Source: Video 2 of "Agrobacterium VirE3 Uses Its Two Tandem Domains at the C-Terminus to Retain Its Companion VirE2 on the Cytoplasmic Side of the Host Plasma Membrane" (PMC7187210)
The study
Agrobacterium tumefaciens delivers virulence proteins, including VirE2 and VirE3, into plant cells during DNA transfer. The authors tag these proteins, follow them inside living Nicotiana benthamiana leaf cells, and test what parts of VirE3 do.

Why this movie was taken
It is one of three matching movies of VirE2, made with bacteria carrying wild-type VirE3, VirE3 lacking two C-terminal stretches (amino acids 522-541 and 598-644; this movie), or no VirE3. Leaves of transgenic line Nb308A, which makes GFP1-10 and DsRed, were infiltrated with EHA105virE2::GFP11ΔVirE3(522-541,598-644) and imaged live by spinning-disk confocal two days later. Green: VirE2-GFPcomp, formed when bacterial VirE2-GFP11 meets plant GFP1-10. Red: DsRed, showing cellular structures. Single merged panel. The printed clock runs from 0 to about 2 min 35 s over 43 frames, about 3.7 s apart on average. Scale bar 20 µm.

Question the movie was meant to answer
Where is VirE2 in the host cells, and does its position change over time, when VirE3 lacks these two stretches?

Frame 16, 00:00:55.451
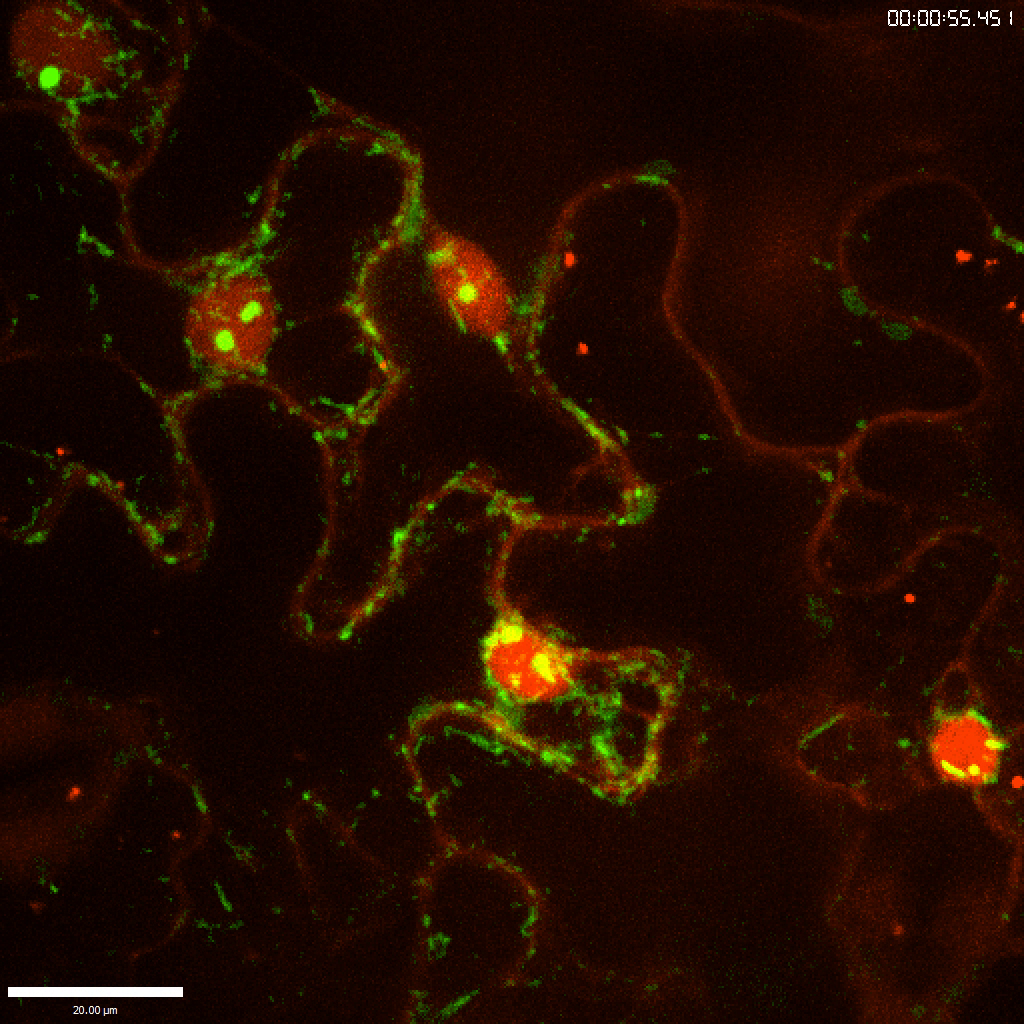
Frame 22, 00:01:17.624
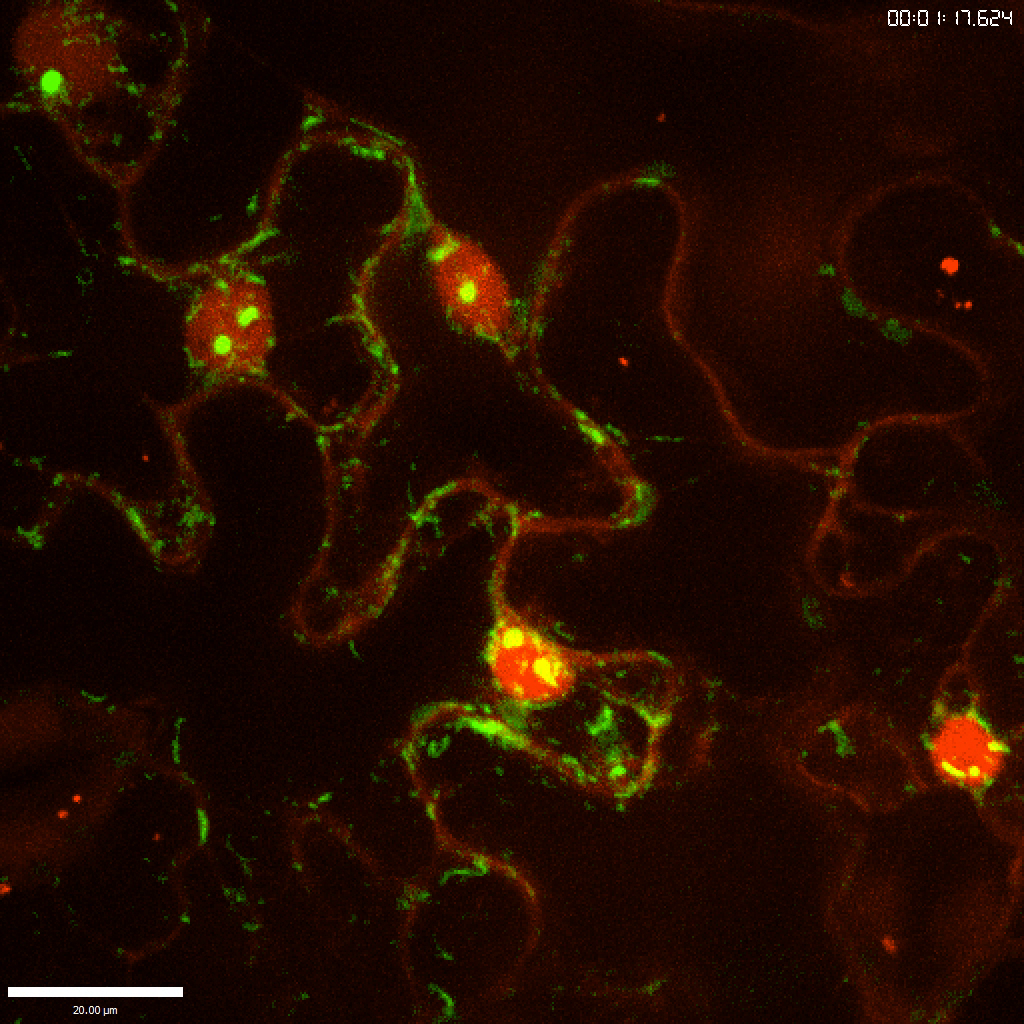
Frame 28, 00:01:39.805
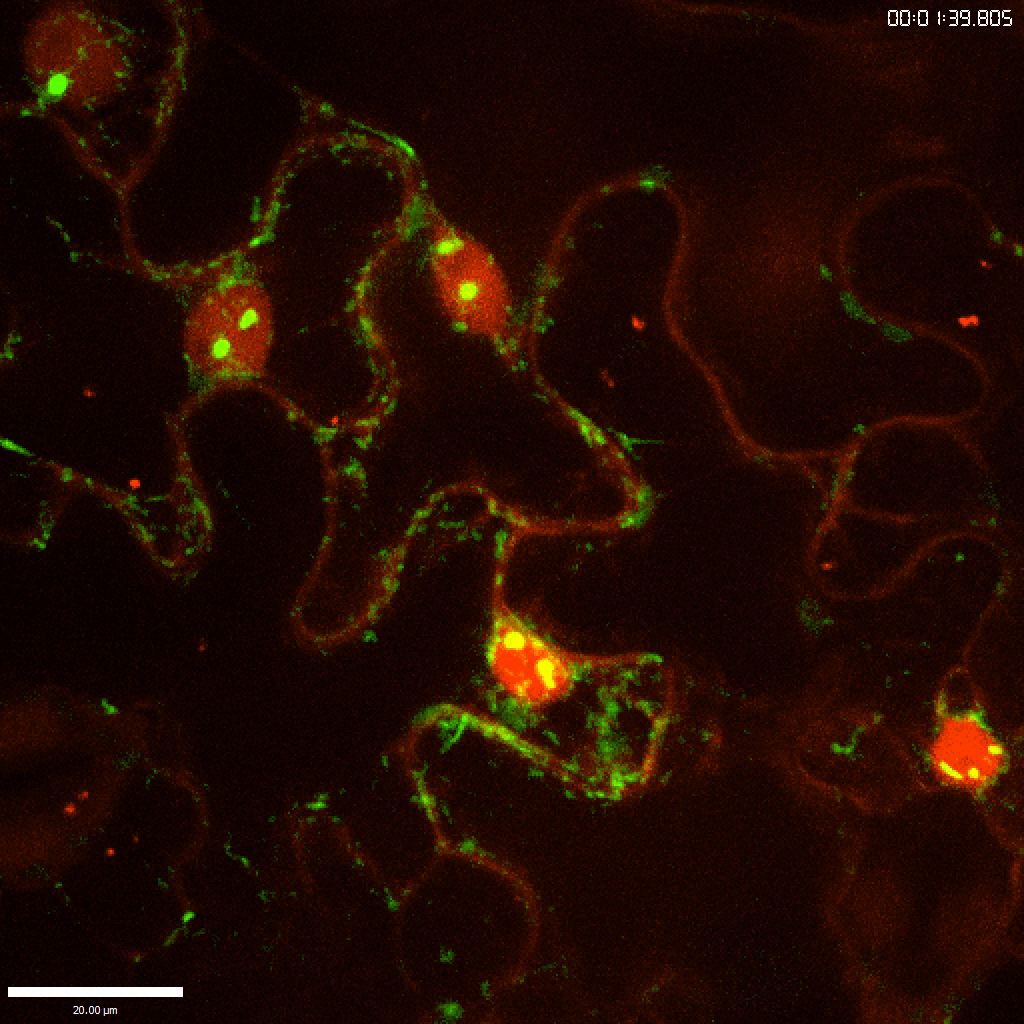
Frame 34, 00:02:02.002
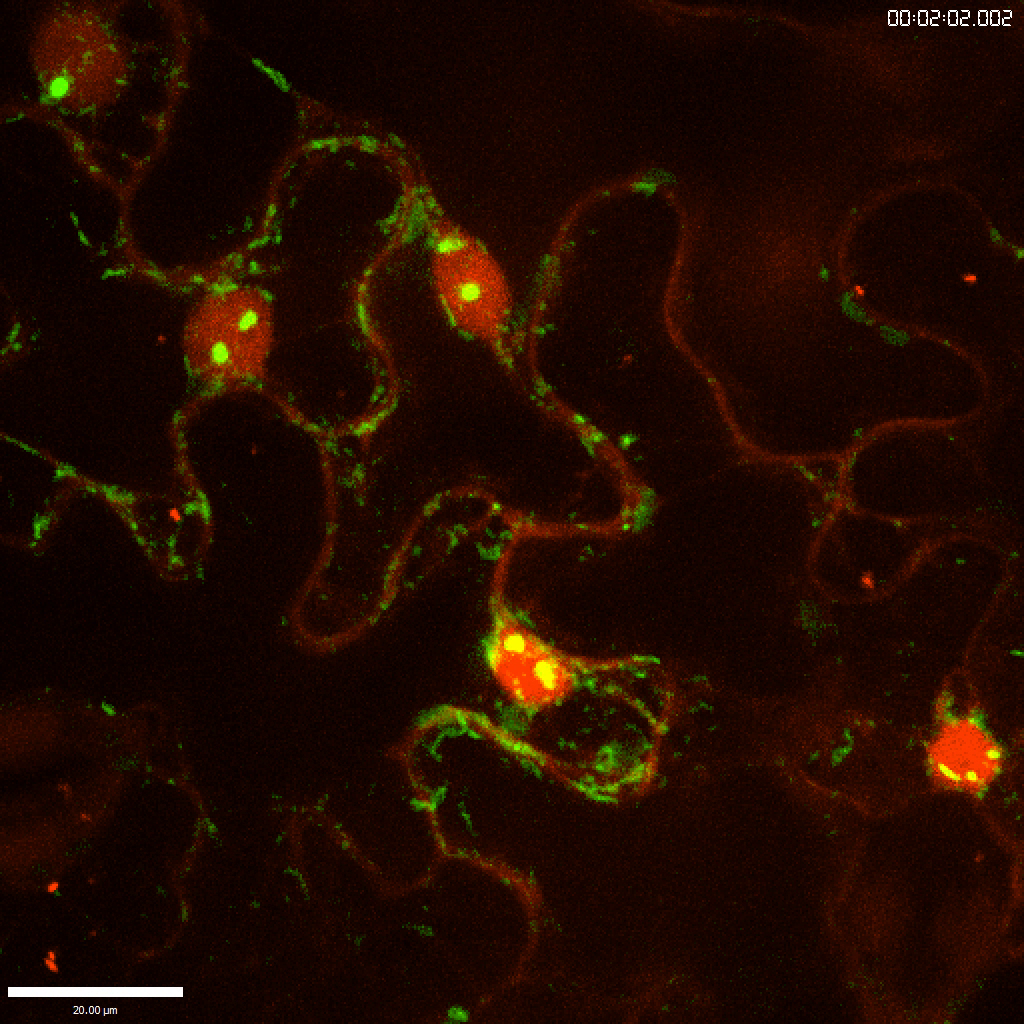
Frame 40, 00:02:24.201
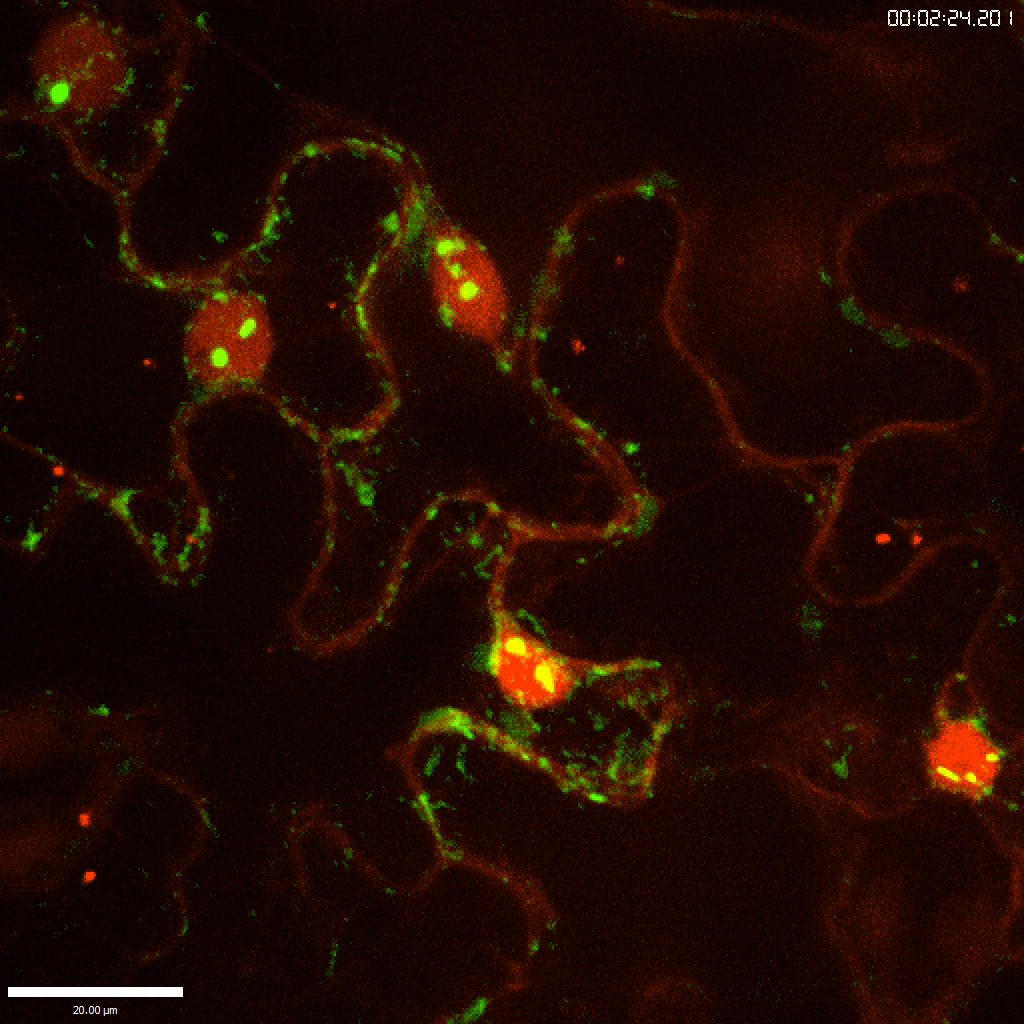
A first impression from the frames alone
One isolated VirE2 filament stays at one site for over a minute and changes from a straight bar to hooked or curled shapes. Seen: around frames 15-17 a straight VirE2 bar lies in this lobe. From frames 19-22 the same site holds a bent, hook- or curl-shaped object, and a small squiggle remains there to the end while filaments elsewhere move away within seconds. Inference, if it is one object: it could be a flexible VirE2 polymer or VirE2-coated T-complex that bends and compacts. It could also be VirE2 on a bending ER tubule or actin loop. The notes mention VirE2 arriving near this nucleus but not this stationary, shape-changing object. Its isolation makes it the best place in the field to ask whether VirE2 filaments have their own stiffness.

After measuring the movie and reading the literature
A lingering VirE2 thread bends and folds
In one leaf cell, a thread about 5 µm long made of the bacterial protein VirE2 drifts slowly in a quiet lobe for 107 s while bending and folding; a second long-followed thread does much the same in the companion movie without VirE3.

Agrobacterium sends VirE2 into plant cells, where it can coat the incoming DNA and also polymerise with itself. The first reader noticed one isolated green object that seemed to stay put and change from bar to curl. At full resolution it is real: in 30 of 30 frames, 107 s, a thin object in the right-hand lobe goes through bar, hook, C, S, U, Y and short bar. It overlaps its predecessor in 29 of 29 steps. Including it, only 4 of 39 comparable objects last that long. It drifts 6.5 µm, so "one site" is only rough.

What cannot be tested comes first: one optical plane and no ER, actin or DNA marker leave the cause open. Single-thread identity is inferred. Against it, signal nearly doubles at frame 19 and halves later, and shape correlation falls to 0.09 at 18->19; a second piece may have joined or the thread left focus. Late shortening is therefore not proof of compaction. For it, frame 21 shows a 5.2 µm arc spanning 3.0 µm and frame 25 a nearly straight 5.1 µm span at the same signal, and both survive five thresholds; the U in frame 31 does not. Tilting alone is unlikely.

Bending is common, not special to this thread. By one automatic rule, tracks that are both straight and bent number 17 of 58 here, 6 of 47 with wild-type VirE3 and 40 of 81 without VirE3 (not hand-checked). One isolated thread in the VirE3-null movie was followed for all 43 frames through hook, S and C to a blob. So bending does not need VirE3; one movie per strain cannot say whether VirE3 changes it. I expected threads to be straight when moving and folded when slow; speed and straightness are unrelated in all three movies.

A VirE2-coated T-complex is unlikely, by inference: the table lists no T-DNA or binary plasmid for this strain, and a T-complex should be about 1 µm or less. A DNA-free VirE2 polymer or bundle is the better candidate; VirE2 on a changing ER tubule or actin loop remains open, and the red test cannot exclude it. Stiffness cannot be read, because the forces are unknown.

The source paper shows linear VirE2 and instability at the membrane, but not shape change. I found no description of it, yet the closest primary papers could not be opened. This is a real, repeatable detail of a known kind.

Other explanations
1. VirE2 lying on a remodelling ER tubule or actin loop (about 27%; could coexist). For: VirE2 reported on ER/actin. Against, weakly: no DsRed excess under the filament, but DsRed marks neither ER nor actin and the measured red fell below the expected colour bleed, so this test cannot exclude it.
2. Pieces joining, leaving or replacing one another (about 10% as whole explanation; one joining at 18->19 quite possible). For: 1.7-fold signal rise, correlation 0.09. Against: gradual sequence afterwards.
3. Fixed structure drifting or tilting through focus (under 5% alone). For: wall shifts 12.6 px; signal not conserved. Against: orientation changes over one to three frames (24-27); frames 21 and 25.
4. Plastid, compression or splice (under 2%). Plastids here look like diffuse ovals; this is thin and sharp.

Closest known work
Nearest opened in full: PMC5824935, VirE2 moved on ER/actin by myosin XI-K toward the nucleus. Same: motile VirE2 in plant cytoplasm. New here: a followed thread's shape changes. Passages read only: PMC8213393, citing Li 2014 for VirE2-GFP filaments mainly in cytoplasm, no dynamics; PMC3937733, VirE2 filaments on microtubules in yeast; PMC2253637, stiff VirE2-ssDNA rods in vitro; PMC5389803, DNA-free VirE2 forms disordered filaments in vitro. Li 2014 (PMC4282531), Yang 2017 (PMC5358350) and Li and Pan 2017 (PMC5362186), the likeliest places, are not in the open collection; their movies are unchecked.

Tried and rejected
Straight when moving fast, folded when slow: came out negative; speed against straightness, Spearman -0.01, -0.01 and -0.04 (n 310, 244, 373; p 0.93, 0.89, 0.45). Dropped. First run of this test gave no output. Signal conservation as proof of one object: failed. Frame 31 U loop as length evidence: threshold-sensitive, dropped. DsRed excess: core-minus-ring red/green 0.01 (main), 0.16 (Movie 3), both under the apparent bleed of 0.34; inconclusive. Uniqueness: rejected, other long tracks exist. VirE3 effect on bending share (13%, 29%, 49%): one movie each, so not claimed. Stiffness: forces unknown.

